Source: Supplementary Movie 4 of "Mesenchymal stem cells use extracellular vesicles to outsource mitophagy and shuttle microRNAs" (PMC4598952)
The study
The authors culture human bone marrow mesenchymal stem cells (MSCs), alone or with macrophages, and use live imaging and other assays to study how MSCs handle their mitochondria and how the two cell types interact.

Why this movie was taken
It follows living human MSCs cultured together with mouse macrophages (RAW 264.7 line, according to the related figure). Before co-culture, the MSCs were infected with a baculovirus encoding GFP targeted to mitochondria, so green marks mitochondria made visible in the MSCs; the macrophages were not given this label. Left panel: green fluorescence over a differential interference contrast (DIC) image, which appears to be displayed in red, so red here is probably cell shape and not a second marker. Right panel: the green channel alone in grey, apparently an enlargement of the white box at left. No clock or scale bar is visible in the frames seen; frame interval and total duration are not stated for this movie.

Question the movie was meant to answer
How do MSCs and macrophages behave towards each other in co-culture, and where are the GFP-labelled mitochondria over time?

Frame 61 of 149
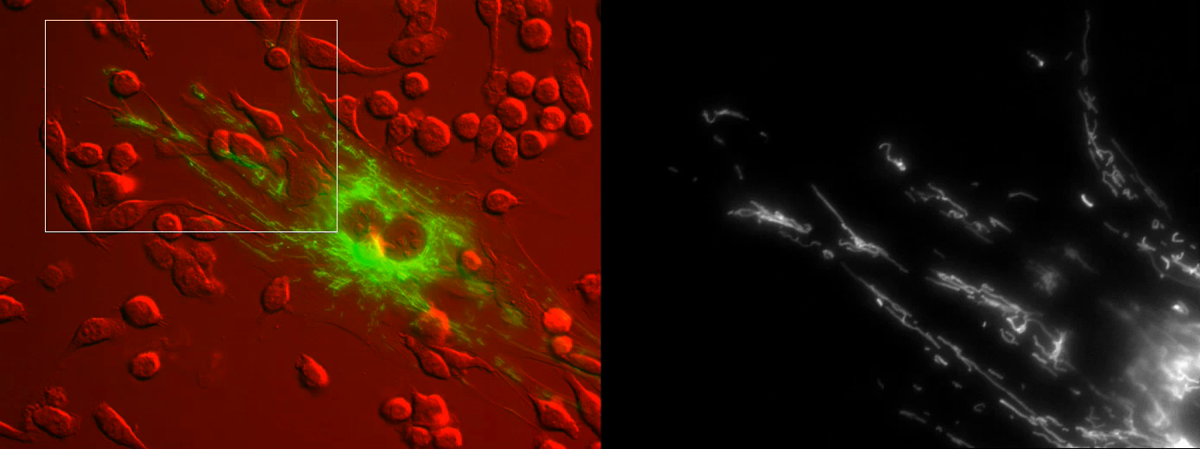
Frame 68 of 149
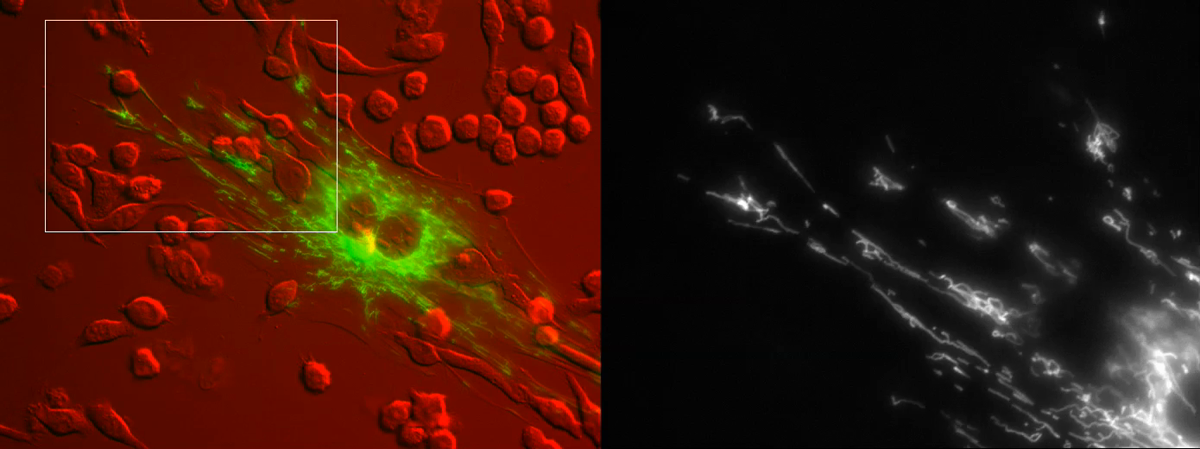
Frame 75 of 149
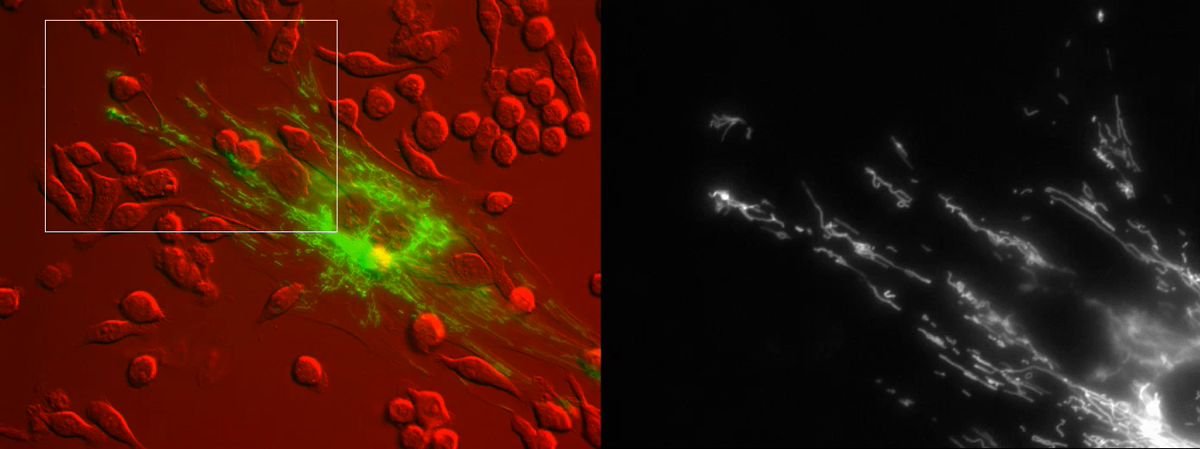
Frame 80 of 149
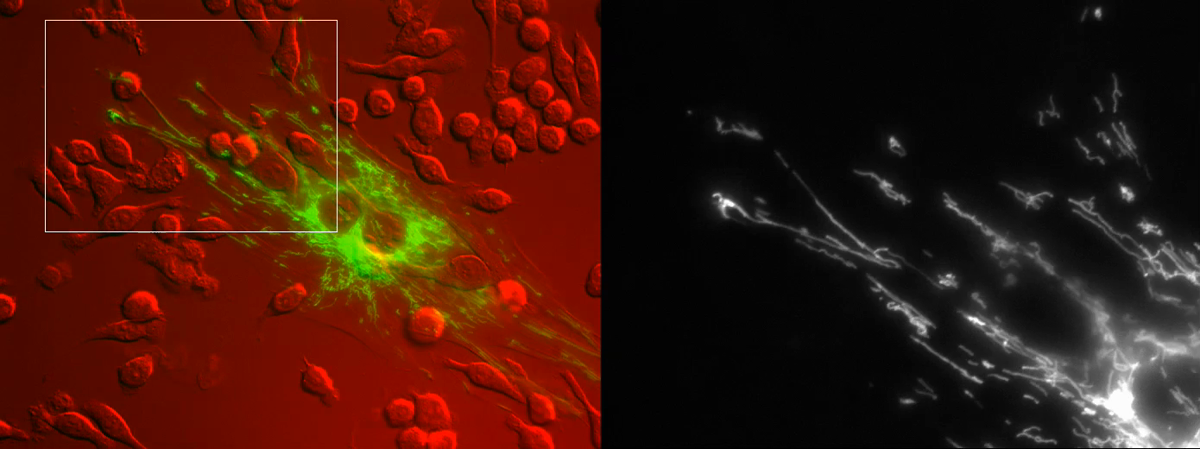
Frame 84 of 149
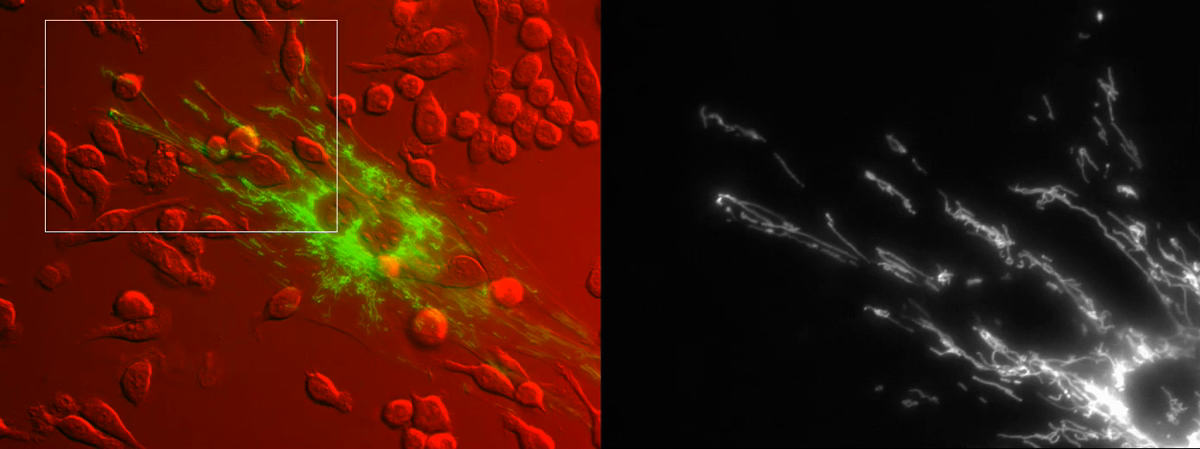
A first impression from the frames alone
A macrophage may wedge beneath or indent the MSC, opening a long-lived organelle-poor void beside a lifted cytoplasmic strip. Seen: a small macrophage becomes a flat, nucleated sheet around frames 58-60. A mitochondria-poor oval then matches its footprint and lasts to the end. The strip beside it is often blurred while neighbouring mitochondria are sharp. Inference: simple pressing from above would flatten the MSC, whereas a macrophage crawling under it would lift the strip out of focus. Known: some blood cells migrate beneath stromal cells (pseudoemperipolesis). The frames cannot say which cell is on top, and a local loss of tracks is also possible. The background does not describe such a void.

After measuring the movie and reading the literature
Macrophages flatten and may crawl beneath stem cells
In one movie of one human stem cell, two macrophages appear as thin sheets within its outline in areas almost free of its mitochondria, one of them seen turning from round to flat, and they more likely lie underneath the cell than on top, although that was not tested directly.

The test that would settle this, a z-stack or membrane labels, is absent from these files. What follows is firm on the sheet and the void, and an inference on which cell is on top.

Around frame 50 a small bright macrophage at the base of the MSC's broad extension pushes out a thin ruffled front. At frames 57-58 its thick body disappears, and from 58-60 a thin sheet with a clear nucleus remains to the end. A second nucleated sheet is present near the MSC's nuclei from frame 70. That makes two sheets in one MSC in one movie, with the flattening itself followed in one.

Both sheets coincide with voids in the MSC's mitochondria. For the first, registered panels and 18 hand-drawn outlines give green at 0.36 of the surrounding ring (median), against 1.32 at the same places before arrival, lower in 18 of 18. Its own outline fits better than outlines from other times in 17 of 18; frame 80 does not, and frame 58 is weak at 0.78. For the second, green is 0.36-0.44 until frame 132, then 0.70; lower than before in 6 of 6.

The strip beside the first sheet is less sharp than a nearby bundle in 14 of 15 frames. Over time it lost contrast about 5-fold, the bundle 2.4-fold, so part of the blur is general. Bright round cells over the perinuclear pool keep green in 3 of 4 measurements, and DIC leak is too small to explain this. But on the extension only 2 of 7 such measurements exceed 1, and teardrop-shaped cells have clear voids. A void therefore does not show that a cell is underneath.

Sharp sheet edges, loss of relief, blurred neighbours and defocused balls over the second sheet favour a position beneath the MSC. I put this at about 65%, with a flat cell denting the MSC from above as main rival (22%).

No other movie opened shows it cleanly (0 of 3). The source paper reports nibbling and transfer. Figures 2, 3a, 5 and Supplementary Figure 2 do not mark a sheet or void, and Figure 3a follows another part of this very cell. Crawling under adherent cells is known for neutrophils under endothelium. What is left as new is a macrophage, an MSC host and a mitochondria-poor footprint: a new case of a known kind. Whether it disturbs scoring of mitochondrial transfer is untested.

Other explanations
1. Macrophage spread flat on top, denting the MSC (about 22%). For: round and teardrop cells on the extension, some probably on top, also have low green. Against: strip more blurred than bundle in 14 of 15 frames; balls on the pool keep green in 3 of 4 measurements (0.87 in the fourth).
2. Macrophage in a gap or fold between MSC lobes (about 10%). For: movie 5 spindles end at a retracting edge. Against: fibrous MSC texture continues around sheet 1 in DIC.
3. Macrophage wholly inside the MSC (about 2%). Against: thin, ruffling, changing outline, no vacuole rim.
4. Independent loss of mitochondrial tracks or MSC retraction alone (about 1%). For: frame 80 fits outlines from other times as well as its own. Against: own outline fits better in 17 of 18.
5. Focus drift or bleaching contributes to the late blur (bundle also falls 2.4-fold) but cannot make a moving void with sharp filaments around it.

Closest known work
Nearest paper opened: PMC8167051, neutrophils crawling underneath cultured endothelial cells by TIRF, more deformed below (circularity 0.43) than above (0.74). Same: a leukocyte changes shape under an adherent cell. Different: neutrophils and endothelium; the passages read do not deal with host mitochondria. What is left as new: a macrophage, an MSC as host, and a mitochondria-poor footprint. 
PMC8437435 (abstract only): leukocytes pass underneath protruding endothelial edges. 
PMC3849145 and PMC4620509 (opened): no match for beneath or emperipolesis. 
Pseudoemperipolesis under stromal cells is recalled knowledge; searches did not bring up an open paper demonstrating it, so it is a lead only.

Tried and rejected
Void alone as proof of being underneath: rejected (teardrop cells, and 5 of 7 round-cell measurements on the extension, also below 1). DIC leak into green as the reason for bright balls on the pool: tested, too small. Movie 5 as a clean repeat: rejected. Blur as wholly local: rejected. Frame 58 as evidence for the void: weak (0.78). Fibroblasts as a control: one field, not counted. Frame-to-time calibration: not attempted.

